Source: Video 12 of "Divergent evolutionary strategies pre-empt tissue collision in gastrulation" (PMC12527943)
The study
The authors compare fly species and perturb Drosophila melanogaster embryos to ask how neighbouring tissues that change shape at the same time, especially head and trunk, affect each other mechanically.

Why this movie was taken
Two living Drosophila embryos are shown side by side, both injected with btd double-stranded RNA (Buttonhead is needed to start the cephalic furrow, a transient fold at the head–trunk boundary) and both overexpressing Inscuteable in the head, to turn cell divisions from in-plane to out-of-plane. The authors sorted such embryos into Class I (left) and Class II (right) by phenotype. Grey shows cell membranes (3xmScarlet-CaaX). Top: lateral surface projection, head to the left; bottom: z-axis reslice, a cross-section view through the epithelium. Arrows are the authors' marks: white, posterior midgut invagination; magenta and cyan, sites of interest at the head–trunk boundary and near or inside the head's mitotic domains, respectively. Two-photon imaging, about 90 s per frame; the clock runs from -4.5 to 84 min relative to gastrulation onset. Scale bars 30 µm.

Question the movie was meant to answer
When head divisions are re-oriented in embryos lacking btd function, what happens to the shape of the epithelium at the head–trunk boundary and in the head, and how do the two classes compare?

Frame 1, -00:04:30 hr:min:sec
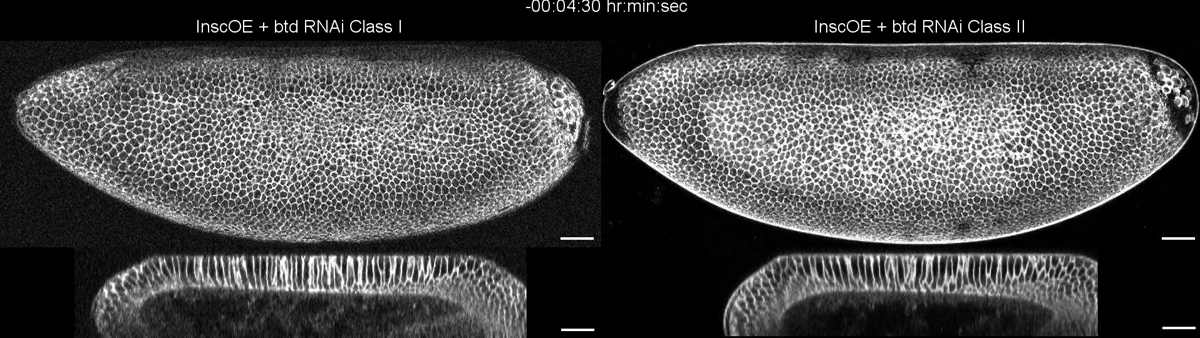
At the end of cellularization, each embryo is a single-layered epithelial shell around yolk. Membrane-labelled cells tile the surface in a near-uniform mesh; in the reslice they stand as tall columns, with flat apices and aligned bases above the dark yolk. Round pole cells, the germline precursors, sit at the posterior end.

Normally, gastrulation soon sets several tissues moving at once. The posterior midgut invaginates, carrying the pole cells inward, while the germband narrows and lengthens by cell intercalation. In the head, patches called mitotic domains enter division; their cells round up and divide mostly in the plane, enlarging the area they occupy. Head and trunk therefore push toward each other, and in earlier work embryos lacking the cephalic furrow often buckled at their boundary. An early, patterned furrow probably takes up that compression.

Here, btd RNAi should remove the furrow, while Inscuteable should turn head spindles along the apical–basal axis, sending one daughter inward and reducing in-plane expansion. The experiment therefore asks whether head divisions contribute to buckling.

For now both embryos look alike: neither shows a fold at the head–trunk boundary, rounded mitotic cells or displaced pole cells. Any class difference in tissue folding has yet to appear.

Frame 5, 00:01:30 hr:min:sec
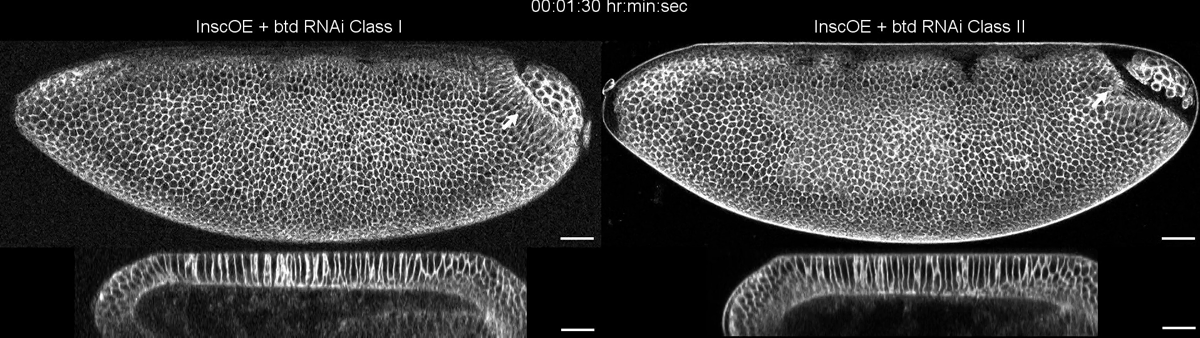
The posterior midgut primordium has begun to fold inward in both embryos, the first tissue here to deform strongly. Around time zero the posterior plate flattens and tilts dorsally, and by 1.5 min it forms a shallow cup at the white arrow, carrying the pole cells dorsally and forward. In other work, Torso-dependent Fog signalling activates Rho and myosin II here, so the cells constrict their apices; that is probably the engine, though myosin is not labelled. Cells bordering the plate look elongated, as expected if it is pulling on its neighbours.

The head–trunk boundary stays flat in both reslices, with tall columns and no shortened cells dipping inward. The cephalic furrow normally starts about now, so its absence fits effective btd knockdown. No rounded head cells are evident, so Inscuteable has had no divisions to reorient. The fading membrane signal in the Class II trunk probably reflects projection depth. The classes still match in both regions of interest.

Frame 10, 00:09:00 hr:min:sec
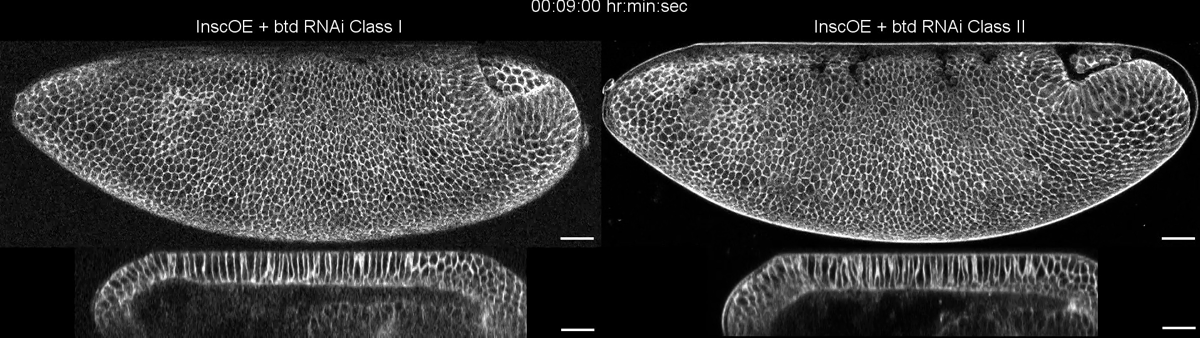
The posterior midgut is turning from a shallow cup into a deep pocket, and germband extension is beginning behind it. In both embryos the posterior plate rotates onto the dorsal side without pausing. Its front edge sharpens into a cleft, and the tissue behind rolls around the pole, carrying the pole cells forward until they are partly hidden. Cells flanking the cleft lengthen and fan toward it, and ectodermal cells behind and below it become stretched around the pole. In other work, midgut invagination pulls on the germband in this way while myosin-driven intercalation lengthens it. Both probably act here, though I cannot resolve neighbour exchanges.

Trunk tissue moving dorsally and forward should begin to load the head–trunk boundary, yet the columns there remain tall and the surface flat. The missing furrow now supports btd loss more strongly than at 1.5 min. Some head cells have broader outlines, but none clearly rounds up or divides, so Inscuteable's effect remains untested and the classes still match there.

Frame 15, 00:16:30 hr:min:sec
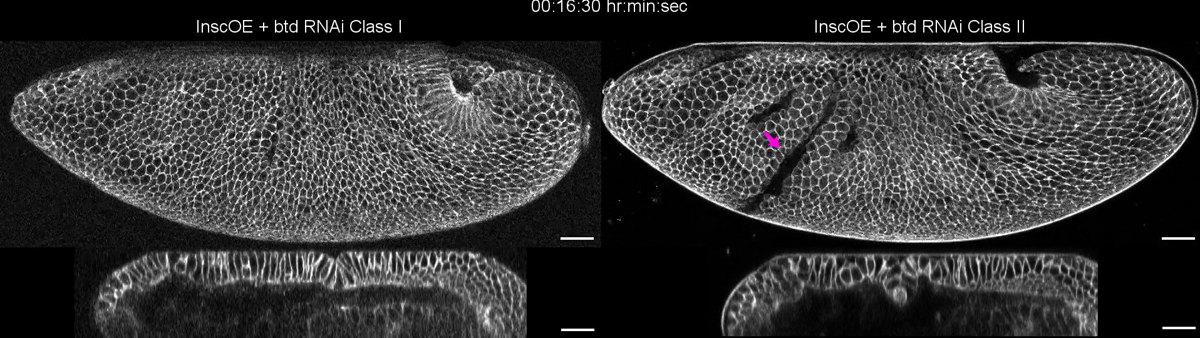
The epithelium is now buckling at the Class II head–trunk boundary, while Class I gives way far less. In Class II, a ventral dip opens by 10.5 min and others by 12–13.5 min; by 15–16.5 min they join into a long oblique cleft (magenta arrow), with shorter clefts in the head in front and the trunk behind. By 16.5 min the reslice shows a narrow fold, about 14 µm deeper than its neighbours, with rounded cells bulging into the yolk.

This late, patchy, multiple folding fits compression better than a delayed cephalic furrow, which normally starts early as one patterned line. The study's embryo with btd RNAi alone folds in section at about 12–13.5 min, so Inscuteable has brought Class II little delay. The germband is advancing as the midgut pocket deepens and swallows the pole cells, while head cells beside the clefts enlarge and round, probably entering mitosis. Both could supply load; in other work, furrowless embryos fold only if both are present (PMC12527948).

Class I head cells also broaden, but only a small slit opens, with fanned columns in section. It lies about 44% of the way along the embryo, level with Class II's short rear cleft, whereas Class II's main cleft crosses mid-flank near 33%. It may therefore be just behind the boundary proper, which stays shut. Perhaps Inscuteable reduces head expansion more effectively there, but spindle orientation is not visible.

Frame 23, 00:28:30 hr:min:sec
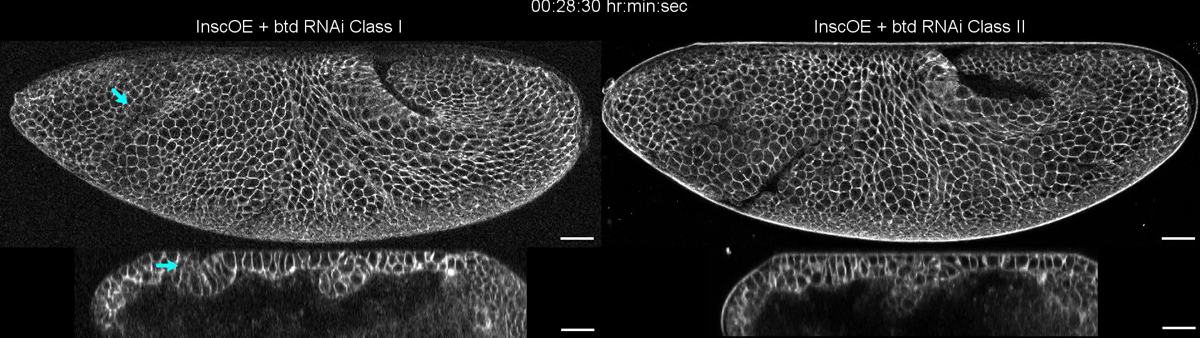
The two classes now diverge in a new way: Class II's surface clefts close over a fold that stays deep, while the Class I head sinks inward. In Class II, the shorter clefts close and the long one shrinks to a ventral remnant with about a quarter of its 16.5-min opening. Yet in section the boundary cells remain about 20 µm deeper than their neighbours, as the narrow fold widens into a mass several cells deep. The surface has closed without the tissue unfolding, so load has probably not simply vanished.

Here some rounded cells appear split by a bright new wall between side-by-side daughters, beside the cleft at 22.5 min and in the head at 25.5 min. At least some Class II divisions therefore look in-plane, despite Inscuteable. From about 25 min a thin furrow also creases the Class II head.

In Class I, rounded cells sink from 18 min beneath the slit as a basal bulge that reaches about 20 µm, though the slit itself nearly closes. By 27 min, an indentation forms in the head (cyan arrows), with cells sagging toward the yolk. Reoriented divisions could drive this by depleting apical area or placing daughters basally, but compression is an alternative, and spindles are unseen.

Meanwhile the germband and midgut opening keep advancing in both embryos, and trunk cells ahead of the germband lengthen dorsoventrally, as expected under head–trunk compression.

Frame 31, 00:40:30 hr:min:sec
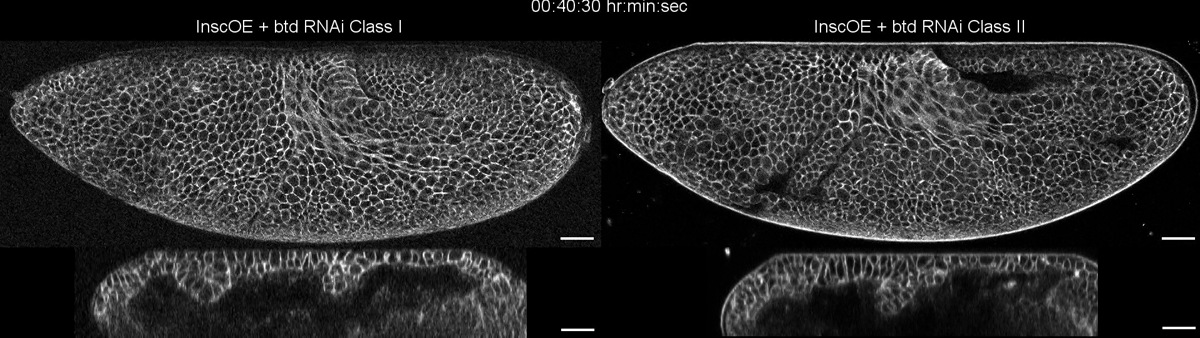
The Class II head–trunk boundary is opening again at the surface, above a fold that never flattened. Its cleft, only a ventral pit from about 31 min, lengthens obliquely by 40.5 min with a parallel cleft behind it, while rounded cells deepen the bulge into the yolk from about 22 to 30 µm. Just before this, trunk cells behind the boundary broaden and round, then give way to a finer mesh, suggesting mitosis. Trunk divisions and the germband's continued advance could both renew compression.

The heads fold in both classes, but unequally. Class II's head crease opens as a small pit near 34 min and closes by about 37 min. Class I's head indentation also closes apically, yet the cells beneath form a rounded, several-cell-deep mass reaching about 25 µm, and its more posterior bulge persists without a comparable surface cleft. Reoriented divisions could have placed cells there, but so could a fold that sealed above them.

Between germband and head, presumptive amnioserosa cells stretch and, in Class II, flatten, probably becoming squamous. Class I's midgut opening narrows; Class II's stays open, and a new dip appears in its posterior trunk from about 30 min and widens.

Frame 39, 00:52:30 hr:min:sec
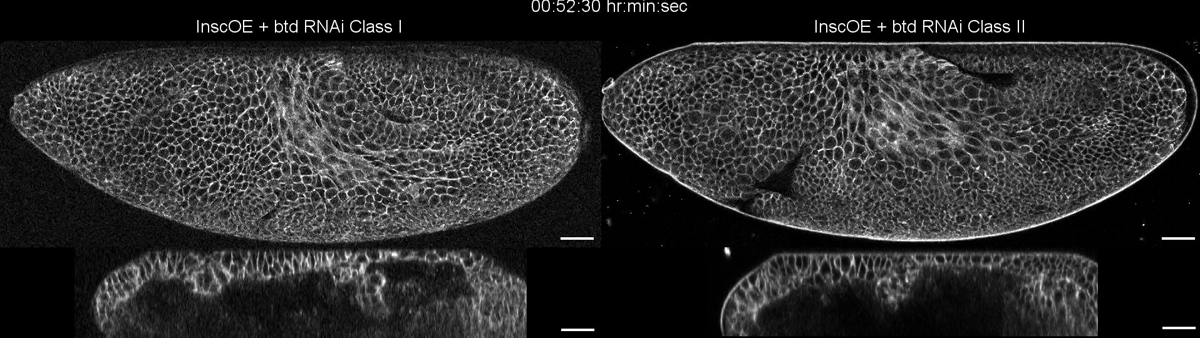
The Class II head–trunk boundary now concentrates its deformation in one persistent opening. By 45 min the parallel cleft behind closes, while the front cleft becomes a wedge-shaped pit near the ventral side and stays open. Its basal bulge shrinks in the reslice, so part of the fold is flattening even as the pit holds. The posterior trunk dip lengthens into a slit by about 48 min, then closes by 51, another transient buckle. Its midgut opening narrows too.

Class I's head mass becomes smaller and shallower, perhaps because cells reinsert or disperse. Its boundary mass persists, and from 51 min a rounded cluster appears deeper, just behind it. These could be boundary cells leaving the epithelium, but advancing midgut or other internal cells entering the section fit too. A small ventral slit returns at the boundary.

In Class I, lateral trunk cells round up while the finer ventral mesh expands toward them, consistent with later mitotic domains. Presumptive amnioserosa cells broaden further, most clearly in Class II, supporting squamous flattening.

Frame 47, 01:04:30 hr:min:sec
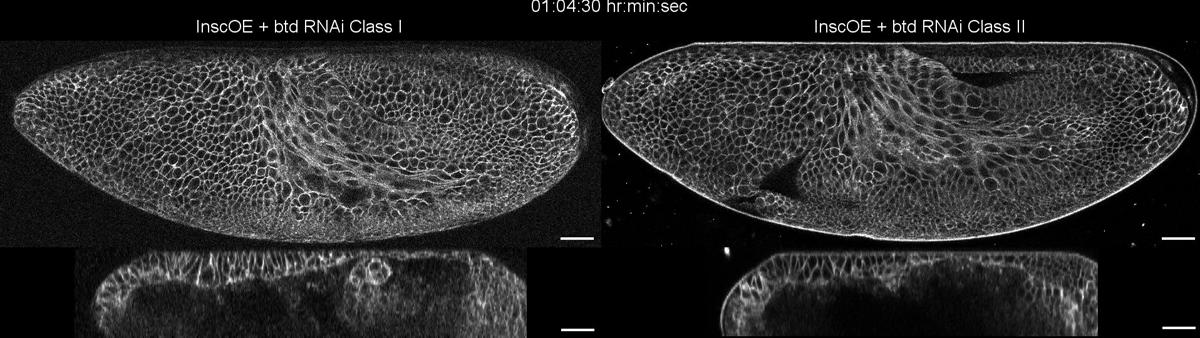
Class I is returning to a flatter epithelium, while Class II keeps its boundary opening. In Class I, the boundary bulge disappears from the section by about 58 min, the small ventral slit closes by 63 min, and the head mass shrinks until mostly columns remain at 64.5 min. Most of these cells were therefore probably not lost permanently, though movement out of the section could also hide them.

The deeper cluster instead becomes a compact ball, separated from the thin epithelium above. This favours advancing midgut or enclosed pole cells over cells leaving the boundary, my other suggestion last time.

Class II's bulge also flattens in section, yet its ventrolateral pit stays open, so the remaining deformation is local. Presumptive amnioserosa cells continue stretching between the germband's arms. Beside them in Class I, rounded trunk cells become fewer and a dark patch opens from 60 min, possibly a depression or very flat cells. Class I's midgut opening seals; Class II's persists.

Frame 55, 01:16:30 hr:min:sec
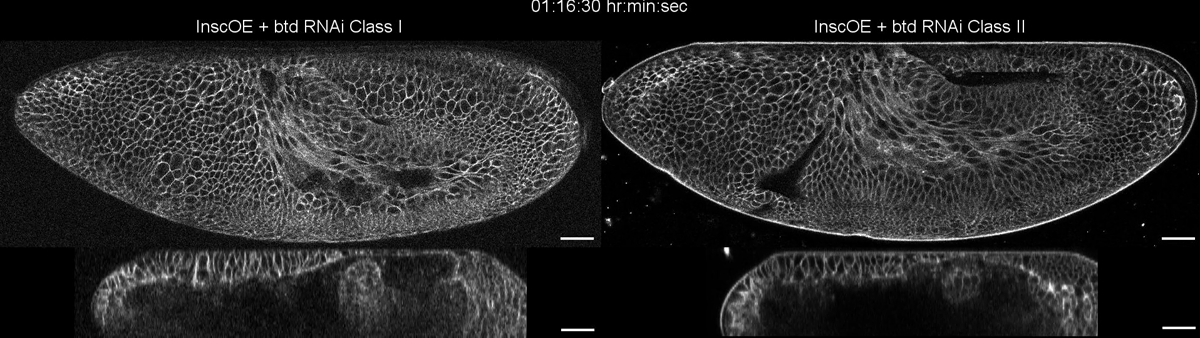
The Class II head–trunk boundary is deforming again, while Class I stays smooth there. From about 70 min Class II's wedge-shaped pit narrows and extends dorsally, reaching mid-flank as an oblique cleft by 76.5 min. Finely meshed trunk cells crowd its rear edge, so renewed compression may be squeezing an already weakened line; normal later head morphogenesis could contribute. Its reslice stays flat, so the fold lies outside that section.

In Class I, the dark patch spreads along the germband's edge and splits into several broad areas with faint outlines. The epithelium in section remains thin and continuous, favouring very flat, probably squamous amnioserosa cells over a depression. Some ventral head cells and dorsal trunk cells enlarge and round, perhaps entering another mitosis, without visible folding.

Class I's deep ball grows into a many-celled mass, and a similar cluster appears in Class II by 75 min. Its presence in both further supports an internal structure such as advancing midgut with pole cells.

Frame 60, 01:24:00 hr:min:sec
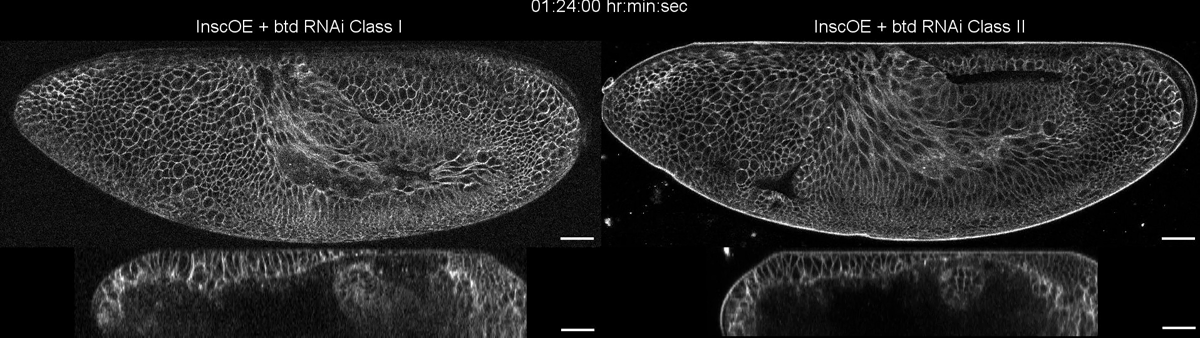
The Class II head–trunk boundary is relaxing again, back to its ventrolateral pit. The oblique cleft narrows from about 79.5 min and its dorsal arm closes by 82.5, leaving columns of cells in contact, so last note's extension was another reversible buckle. The pit shrinks too, to under half its area at 76.5 min, but does not close. That suggests a lasting weak point rather than a fold driven by cell shape change, though it may be closing slowly.

Class I stays smooth at the surface of the head and boundary. In section, however, a few head cells protrude basally again from about 79.5 min; they could be delaminating neuroblasts, which leave the head epithelium around this stage, or a remnant of the earlier mass.

In Class I, the posterior dark area narrows to a slit as neighbouring cells close in and faint outlines fill it, while the anterior area merges into a broad, weakly outlined sheet. Rounded cells along the germband edge become fewer and the edge smooths, probably as mitoses finish beside spreading amnioserosa. Its deep mass loses its sharp border.

Overall, Class II opens repeatedly at the boundary, whereas Class I forms mainly basal bulges, in the head and near the boundary, that largely resolve. Reoriented divisions could explain Class I's head infolding, but spindles were never visible.

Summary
Several tissues change shape at once in a closed epithelial shell, so each loads its neighbours. From about 1.5 min the posterior midgut cups inward, and by 9 min it carries the pole cells forward as the germband begins to extend. Neither head–trunk boundary forms an early, patterned furrow, consistent with btd loss. The Class II boundary instead buckles late and irregularly: dips from 10.5 min join into a cleft by 15–16.5 min, which shrinks at the surface by 28.5 min and lengthens again by 40.5 min. Beneath, one fold persists, about 14 µm deep at 16.5 min and 30 µm at 37–48 min, then flattens by about 65–75 min. A ventrolateral pit stays open from 45 to 84 min, extending dorsally around 70–76.5 min, then shrinking by half. Class I folds less at the surface, but cells bulge basally near the boundary from 18 min and in the head by 27 min; by about 64.5 min the epithelium is nearly smooth. Meanwhile presumptive amnioserosa cells stretch and flatten beside the germband. Mitosis and germband advance probably supply the compression: in other work, furrowless embryos do not fold when either is removed (PMC12527948). Force was not measured here.

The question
Partly answered. Both classes deform at or near the boundary, so Inscuteable does not abolish instability there. Class II forms deep, recurrent surface clefts and keeps an open pit (16.5, 40.5, 64.5, 76.5 and 84 min); its head creases only briefly (about 25–37 min). Class I shows only small slits with a slower basal bulge, plus a head indentation that becomes a mass several cells deep (27–40.5 min) and largely resolves by 64.5 min. In another of the study's movies, an embryo with btd RNAi alone folds in section at about 12–13.5 min to 26–29 µm, much like Class II. One reading is that effective reorientation in Class I relieves boundary compression while folding the head inward, with Class II reoriented less; a few Class II cells do appear to divide in-plane. The movie cannot establish this: spindles are unseen, there is one embryo per class, and classes were sorted by phenotype.

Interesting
1. Class II's cleft closes and reopens at the surface while the tissue beneath stays folded for about 50 min. Surface closure may hide stored tissue rather than show relief of load, or the boundary may be intrinsically soft. I am confident of the persistence, not the cause. Laser ablation over time could separate falling compression from a sealed fold.

2. Class I's head mass closes apically, then shrinks into a mostly columnar layer. Displaced cells may reinsert, as in the fly follicular epithelium (PMC11075550), though dispersal or movement out of section could look the same. Confidence is moderate for the shrinkage and low for reinsertion. Tracking daughters with nuclear, spindle and polarity markers would decide.

3. Class II's posterior trunk dips from about 30 min, becomes a slit by 48 min and closes by 51 min, away from the head boundary. Compression may therefore spread or arise locally from trunk divisions. Confidence is low with one embryo. More embryos, a mitotic marker and string (cdc25) mutants lacking these divisions would test it.

